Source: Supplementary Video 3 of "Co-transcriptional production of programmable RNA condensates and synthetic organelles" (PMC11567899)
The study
The authors design four-armed RNA "nanostars", each folding from one strand as T7 RNA polymerase transcribes it from a DNA template. Arms end in self-complementary kissing loops meant to pair only with the same design. The study tests what these RNAs do in bulk solution and in water-in-oil droplets.

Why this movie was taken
It is a cell-free, bulk test of designs A and B transcribed together in glass capillaries at 30 °C. Red is A (malachite green aptamer with its dye); cyan is B (Broccoli aptamer with DFHBI). Five panels, left to right, have template ratios [A-T]/[B-T] of 0.25, 0.50, 1, 2 and 4, with total template constant. Epifluorescence, contrast enhanced, so brightness may not be comparable between panels. Images were taken every 15 min for 10 h, then every 30 min; the printed clock runs from 00:15 to 42:00 (h:min) from the start of imaging, which began 1–2 h after mixing. Scale bars 50 µm.

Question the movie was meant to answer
When A and B are transcribed together, how are the red and cyan signals arranged over time, and does the template ratio make a difference?

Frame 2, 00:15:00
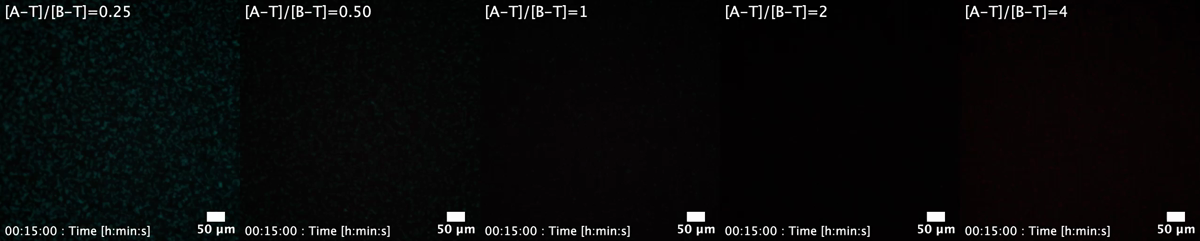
The system is a cell-free condensate factory: T7 RNA polymerase reads two DNA templates, and each transcript folds as it emerges into a four-armed nanostar. Kissing loops at the arm tips should pair only with loops of the same design, so each star can bind up to four partners, and enough stars should link into a dense, RNA-rich phase. Design A carries the malachite green aptamer and B carries Broccoli; both dyes fluoresce mainly when bound by a folded aptamer, so signal reports folded RNA. Varying the template ratio at constant total template tests whether A and B condense separately or mix, and how relative supply shapes the outcome.

Transcription has run for one to two hours before the clock started, and B is now assembling where its template is most abundant. At ratio 0.25, only scattered specks were visible at 00:00; by 00:15 Broccoli signal is gathered into many irregular, often elongated clumps, roughly 5–15 µm wide and 10–30 µm long, probably young B-rich condensates still sticking together. At 0.50 there is only faint grain, and ratios 1 and 2 are nearly dark. At ratio 4, A gives a weak, even haze, suggesting dispersed stars or clusters too small to resolve. Contrast scaling prevents ranking RNA yields between mixtures.

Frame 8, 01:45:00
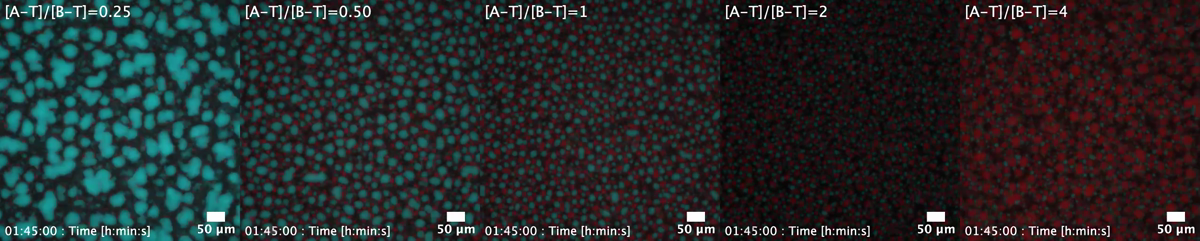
A and B are condensing into separate phases, and template ratio already sets which one dominates. At 0.25, B's branched clumps grow, touch and compact into smoother bodies mostly 30–50 µm wide, with some still joined. This slow rounding suggests a viscous liquid: kissing loops probably break and re-pair, letting surface tension reshape the network while transcription supplies new stars. Broccoli signal also rises steadily.

A appears later there, as small specks in the gaps between B bodies. At 0.50 and 1, B forms progressively smaller, rounder droplets with A specks between them; at 2 both are fine grains; at 4 A had gathered into patches by about 00:30 and these grow, dotted with small B condensates. This lack of obvious mixing supports design-specific pairing. At equal template B's grains stand out first, by about 00:30, and A's by about 01:00, but by 01:45 both are discrete specks of nearly the same size, around 15 µm. B's head start is therefore brief, and it could come from dye brightness or image compression as much as from faster supply.

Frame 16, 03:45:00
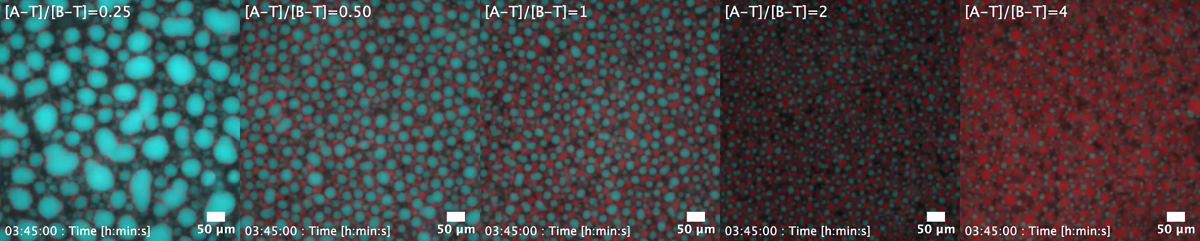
B is coarsening by fusion while both RNAs keep accumulating, and A remains a separate phase. At ratio 0.25, notched and L-shaped B bodies relax toward smooth ovals up to about 80–90 µm across over two hours or so, and two elongated bodies meet and join through a neck that is still open at 03:45. This strengthens the viscous-liquid reading: a notched body shortens from about 115 to 90 µm between 02:00 and 03:45, only about 0.25 µm per minute, which probably reflects kissing loops that must unpair before stars can move. Small B droplets persist in the gaps, so fusion looks more important than large droplets draining small ones.

A now collects as specks and thin, broken rims against B's surfaces. Weak adhesion is possible, but crowding into the remaining space would look similar. At 0.50 and 1, B droplets swell and round yet mostly stay separate, perhaps because A between them hinders contact. At 2, B resolves into small discrete droplets among A specks; at 4, A strengthens into a more continuous, patchy background studded with small B droplets.

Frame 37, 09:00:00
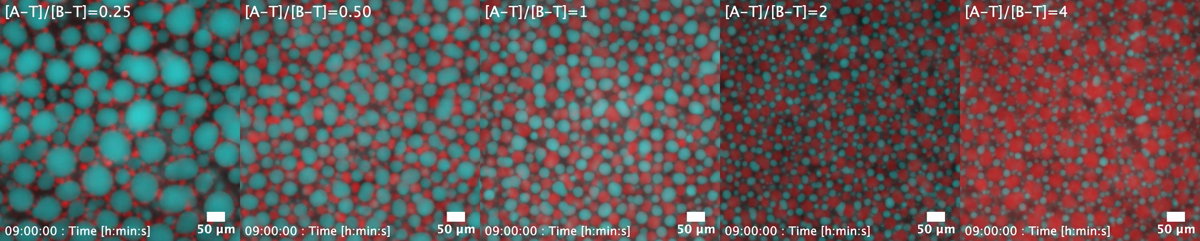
B keeps coarsening by slow fusion, while A gathers into distinct droplets of its own. At ratio 0.25, the necked pair becomes a single notched body by about 05:30 and an oval by about 07:15, and L-shaped and bean-shaped neighbours round up within a few hours. Few other B bodies meet until about 07:15, when small B droplets start joining each other, leaving fewer in the gaps. Surface tension therefore still drives flow, so the B network has not set into a rigid gel.

A's specks grow and brighten into beads lining those gaps, so the "rims" I described look more like rows of small A droplets against B. They may adhere or simply be packed there. At 0.25 only, Broccoli signal across the field falls about 15% after 04:45 although B bodies persist. Bleaching or bodies lying out of focus could do this, and nothing here shows RNA loss.

B droplets enlarge to roughly 40–50 µm at 0.50 and 30–40 µm at 1, with growing A domains between them. At 2, both remain smaller; at 4, A patches thicken and join around B droplets. Separation persists at every ratio, supporting design-specific pairing.

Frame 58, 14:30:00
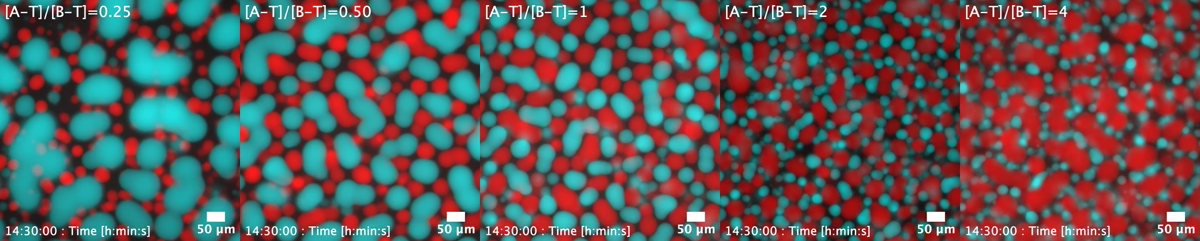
A and B are now both coarsening by fusion, each joining only its own kind, and contacts have multiplied at every ratio: since 09:00 the number of separate bodies has fallen by half or more, with B at 0.50 going from roughly 150 in view to about 60. At ratio 0.25, one group of three B droplets merges from about 10:00, is compact by 12:30, then joins its large neighbour, and the roughly 200 µm body is still notched at 14:30. Larger bodies relax more slowly, as expected for a viscous liquid.

A's beads also merge, reaching about 30–40 µm. They stay round, often with dark gaps beside B, so any adhesion to B is weak. Pale A spots over B bodies are probably droplets overlapping in depth, since they stay discrete.

At 0.50 and 1, B fuses into peanuts and sausages between enlarged A domains, so A slows B's contacts at most. At 2 both grow but stay smaller; at 4, A's haze resolves into lumps among B droplets. The haze clears elsewhere too, suggesting small condensates are being absorbed or settling. Broccoli across the 0.25 field stays level while B bodies brighten and gaps darken, so B is gathering into thicker bodies rather than gaining much RNA.

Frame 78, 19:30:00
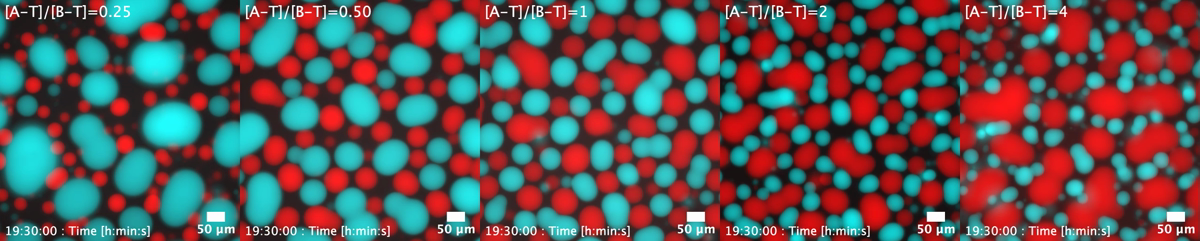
Fusion now dominates at every ratio, and A and B still join only their own kind. At 0.25, B's three-part body loses its notches by about 17:00 and is a smooth oval near 160 µm long by 19:30. Two smaller B droplets touch by 16:00 and are oval by 18:30, so bigger bodies do relax more slowly. An isolated B droplet nearby stays about 60 µm throughout, so draining between droplets looks negligible and new RNA is probably adding little. Broccoli signal brightens as bodies compact, probably because thicker droplets hold more RNA along the light path; thickness may thus also explain some earlier brightness changes.

The ratio 2 mixture changes most: fine grains become distinct ovals, with A's larger than B's. At 4, A's lumps join into lobed bodies over 100 µm among small round B droplets, roughly mirroring 0.25. Dark gaps widen, and neither phase wraps the other, so A–B attraction is weak.

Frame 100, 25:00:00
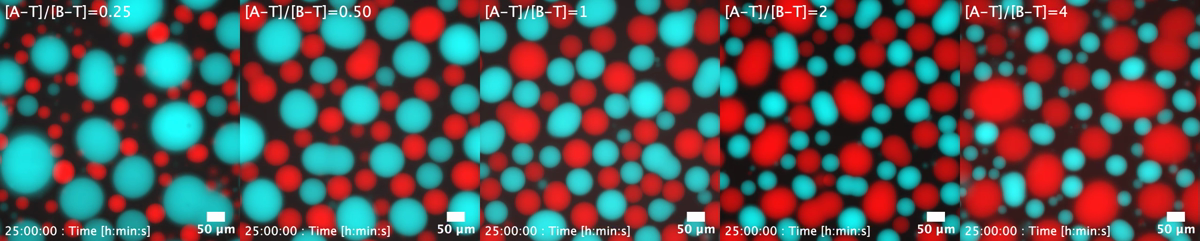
Both condensates still flow and fuse only with their own kind, now in fewer, rounder bodies. The ratio 2 mixture allows a direct comparison: two A pairs join by about 20:30 and 22:00 and are smooth ovals by 25:00, while two B droplets that touch around 23:00 are a barely notched capsule by 25:00. The A bodies are larger, yet round up about as fast, so A is probably no more sluggish than B, and A's kissing loops can evidently also unpair and re-pair. A lone B droplet of about 45 µm keeps its size beside larger ones, again arguing against draining or substantial new growth.

At ratio 4, A's lobed bodies contract into ovals up to about 170 µm and the haze clears, while B remains in small round droplets. At 0.25, B's largest bodies become nearly circular, and two neighbouring B droplets touch at about 20:00 and shorten from a 200 µm dumbbell to a 145 by 108 µm oval by 25:00. Neighbours probably meet through settling or displacement by nearby fusions, and dark gaps opening as bodies compact should make further contacts rarer.

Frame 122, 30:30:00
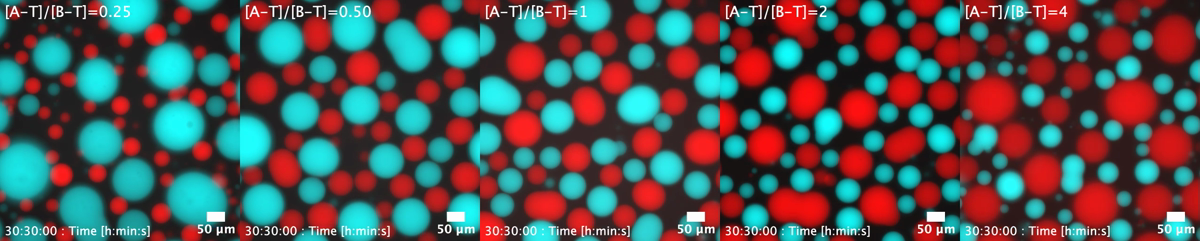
A and B still relax like viscous liquids, and the ratio 2 mixture shows how rounding slows with size. Two A droplets of about 45 µm meet by 26:30 and are round by 29:30, then their product touches a larger A body. A droplets of about 100 and 70 µm join around 25:30–26:00 and are still oval, about 1.2 times longer than wide, at 30:30. The B capsule that formed around 23:00 is nearly round by about 27:30–28:30, at only about 80 µm across. A therefore again looks at least as fluid as B for its size, so its kissing loops probably exchange as readily.

That B body also shifts roughly 40 µm while neighbouring A bodies fuse, and meets a smaller B droplet by about 28:30. Displacement by A's rearrangement may have driven the encounter. B lies against A for hours without mixing.

At 0.50 and 1, new B pairs join while older ones round. At 0.25 and 4, the dominant bodies mainly become circular, so coarsening is slowing there. Small dark spots open inside large B bodies at 0.25, possibly solvent-filled vacuoles. A's malachite green signal starts to fade clearly at 0.50 and 4, while Broccoli holds steady.

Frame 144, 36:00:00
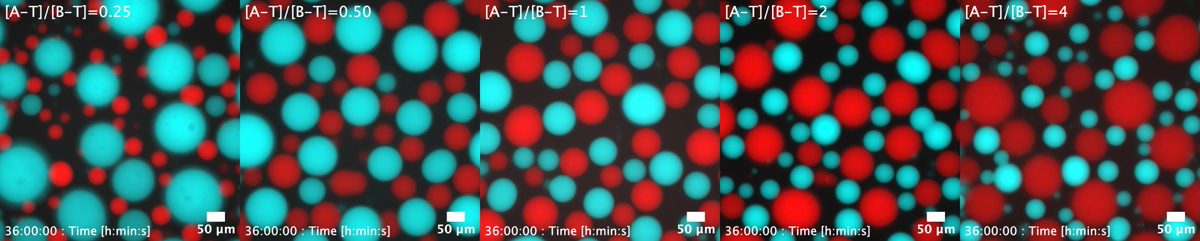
A and B condensates remain fluid more than 30 hours in, and each still joins only its own kind. At ratio 1, an A droplet of about 55 µm touches a 100 µm A droplet by about 32:00, shrinks to a shoulder by 34:00 and is almost absorbed by 36:00, while the B body pressed against them rounds up without mixing. B pairs also join at about 31:30–32:00 at ratios 0.50, 1 and 2, and all are only slightly oval by 36:00. At 0.50, B's sausage becomes nearly circular as two A droplets start merging.

These fusions take about four hours, no slower for their size than in the first hours: bodies near 90 µm lose their elongation with a time constant of about two hours now, against roughly 1.5–3 hours early on. The networks have therefore not measurably stiffened.

A's malachite green signal keeps fading, most at 0.50 and 4, although A droplets keep their size, so this probably reports the dye or aptamer rather than RNA leaving.

At 0.25 and 4, the dominant droplets barely change, and small ones persist beside them. Coarsening is now probably limited by encounters, leaving template ratio recorded in which phase forms the largest bodies.

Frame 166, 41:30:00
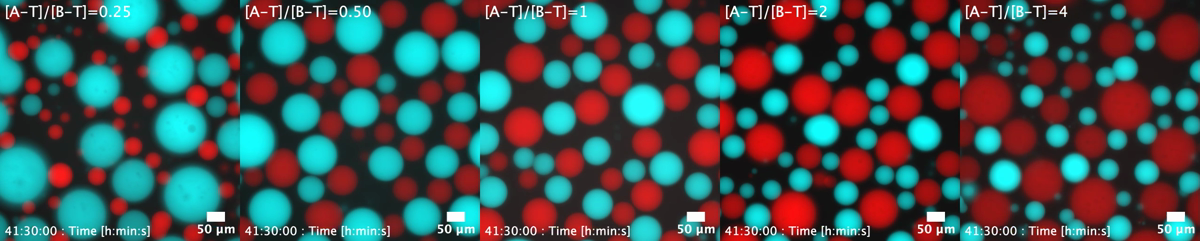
A and B are still liquid after more than 41 hours, and what limits them now is meeting a partner. At ratio 2, a touching B pair of about 70 and 80 µm is a capsule by 38:30, an oval by 39:30 and nearly round at 41:30. That takes over five hours, much like A and B fusions of similar size before it, so the networks show no stiffening. A second B body in the same mixture takes in a smaller neighbour from about 37:00. The merged B bodies glow brighter, which fits thicker droplets rather than new RNA.

At ratio 4, two B droplets of about 40 µm are drawn into a larger one, which is lobed at 37:00 and nearly round by 41:30. At 0.50, two joined A droplets become round. Neighbouring A and B stay unmixed throughout, so loop pairing probably still discriminates.

Isolated droplets, including small ones, keep their size, and 0.25 and 1 barely change. A's malachite green signal nevertheless continues to fall at 0.50 and 4, and faint dark spots, perhaps vacuoles, now mottle A's largest bodies at 4. Template ratio persists as the relative sizes and abundance of two separate phases, with the majority design forming the largest bodies at the extremes.

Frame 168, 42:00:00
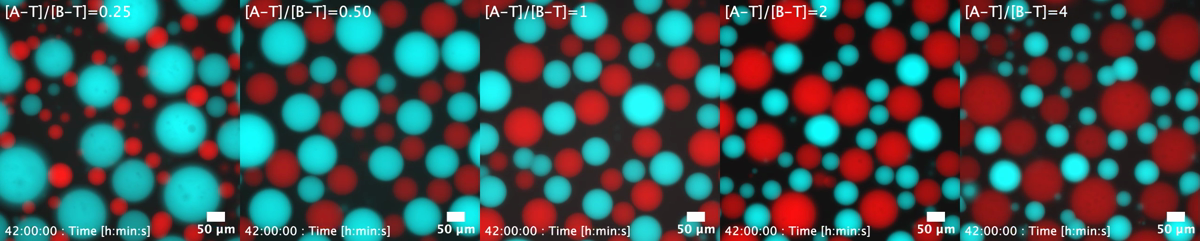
A and B hardly change in this last half hour, as expected if they remain slow, viscous liquids with few partners left in reach. At ratio 2, a B body about 95 µm long stays slightly oval against two A bodies of just over 100 µm. Half an hour is short compared with the several hours earlier fusions needed, so this does not show that the network has set. Those two A bodies look nearly in contact yet keep separate outlines. A thin gap or a difference in height probably still divides them, since A has fused readily before.

At 42 h, each design remains in its own phase at every ratio, which supports loop-specific pairing, though the movie does not test the loops directly. Template ratio persists as a graded shift from large B with small A at 0.25, through similar sizes at 1, to large A with small B at 4. Slow coarsening appears unfinished rather than at equilibrium.

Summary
T7 RNA polymerase transcribes A and B nanostars, which fold as they emerge. Their kissing loops, designed to pair only within a design, probably link them into dense liquid networks. At 00:15, B had formed small clumps at ratio 0.25, while the other mixtures were faint or dark. By 01:45, A and B formed separate specks or droplets in every mixture: large B bodies at 0.25, fine grains of both at 2, and patchy A with small B at 4. Both then coarsened by fusing with their own kind: necks and notches relaxed into ovals, then near-circles. Bodies disappeared fastest between about 09:00 and 20:00, and fusion was rarer after about 25 h as neighbours within reach became fewer. Pairs still merged over several hours up to 41:30, so the networks remained viscous liquids. Isolated droplets kept their size, so fusion drove late growth more than exchange through solution or new RNA.

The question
A and B signals occupy separate condensates that abut without visible mixing, and template ratio sets which forms the larger bodies. Frames 09:00–42:00 show this clearly. At 36:00 and 42:00, bodies shift from large B with small A at 0.25, through similar sizes at 1, to large A with small B at 4. The 00:15 frame is too faint to judge arrangement at most ratios.

The arrangement and the ratio trend are therefore answered clearly. The cause is answered only partly: separation fits design-specific pairing, but no loops were altered here, epifluorescence cannot exclude slight mixing, each ratio is one field, and enhanced contrast prevents comparing RNA amounts between mixtures. In the paper's companion bulk movies, non-sticky versions of A and B stay evenly dispersed, which supports sticky ends as the cause of condensation but does not test A–B selectivity.

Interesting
A's signal fades late although A's droplets persist. From 25 to 42 h, isolated A droplets lose about 40% of their malachite green signal at 0.50 and 4, and 15–20% at the other ratios, with nearly unchanged diameters; Broccoli loses only 2–3%. The same fading occurs in the companion movie of A alone, and in its non-sticky version, so demixing is not needed for it. Confidence in the fading is high; dye loss, bleaching or aptamer damage are guesses. Adding fresh dye, keeping a dark control and running gels would separate them.

A and B barely wet each other. From 19:30, droplets keep rounded outlines where they meet, and neither engulfs the other, suggesting little attraction between designs. Confidence is moderate, because overlap in depth hides contacts. Confocal contact angles, with and without a linker star carrying both loop types, would test this.

Rounding does not slow with age. Bodies of 80–145 µm lose elongation with a time constant of about 1–2 minutes per µm of diameter, at 3–7 h as at 36–41 h, and for A as for B. A three-armed kissing-loop RNA in other work fused far more slowly, at about 58 minutes per µm (PMC11289419). Confidence is moderate, since there are few early fusions and they were still gaining RNA. FRAP and size-matched fusions at different ages, with transcription stopped, would test it.

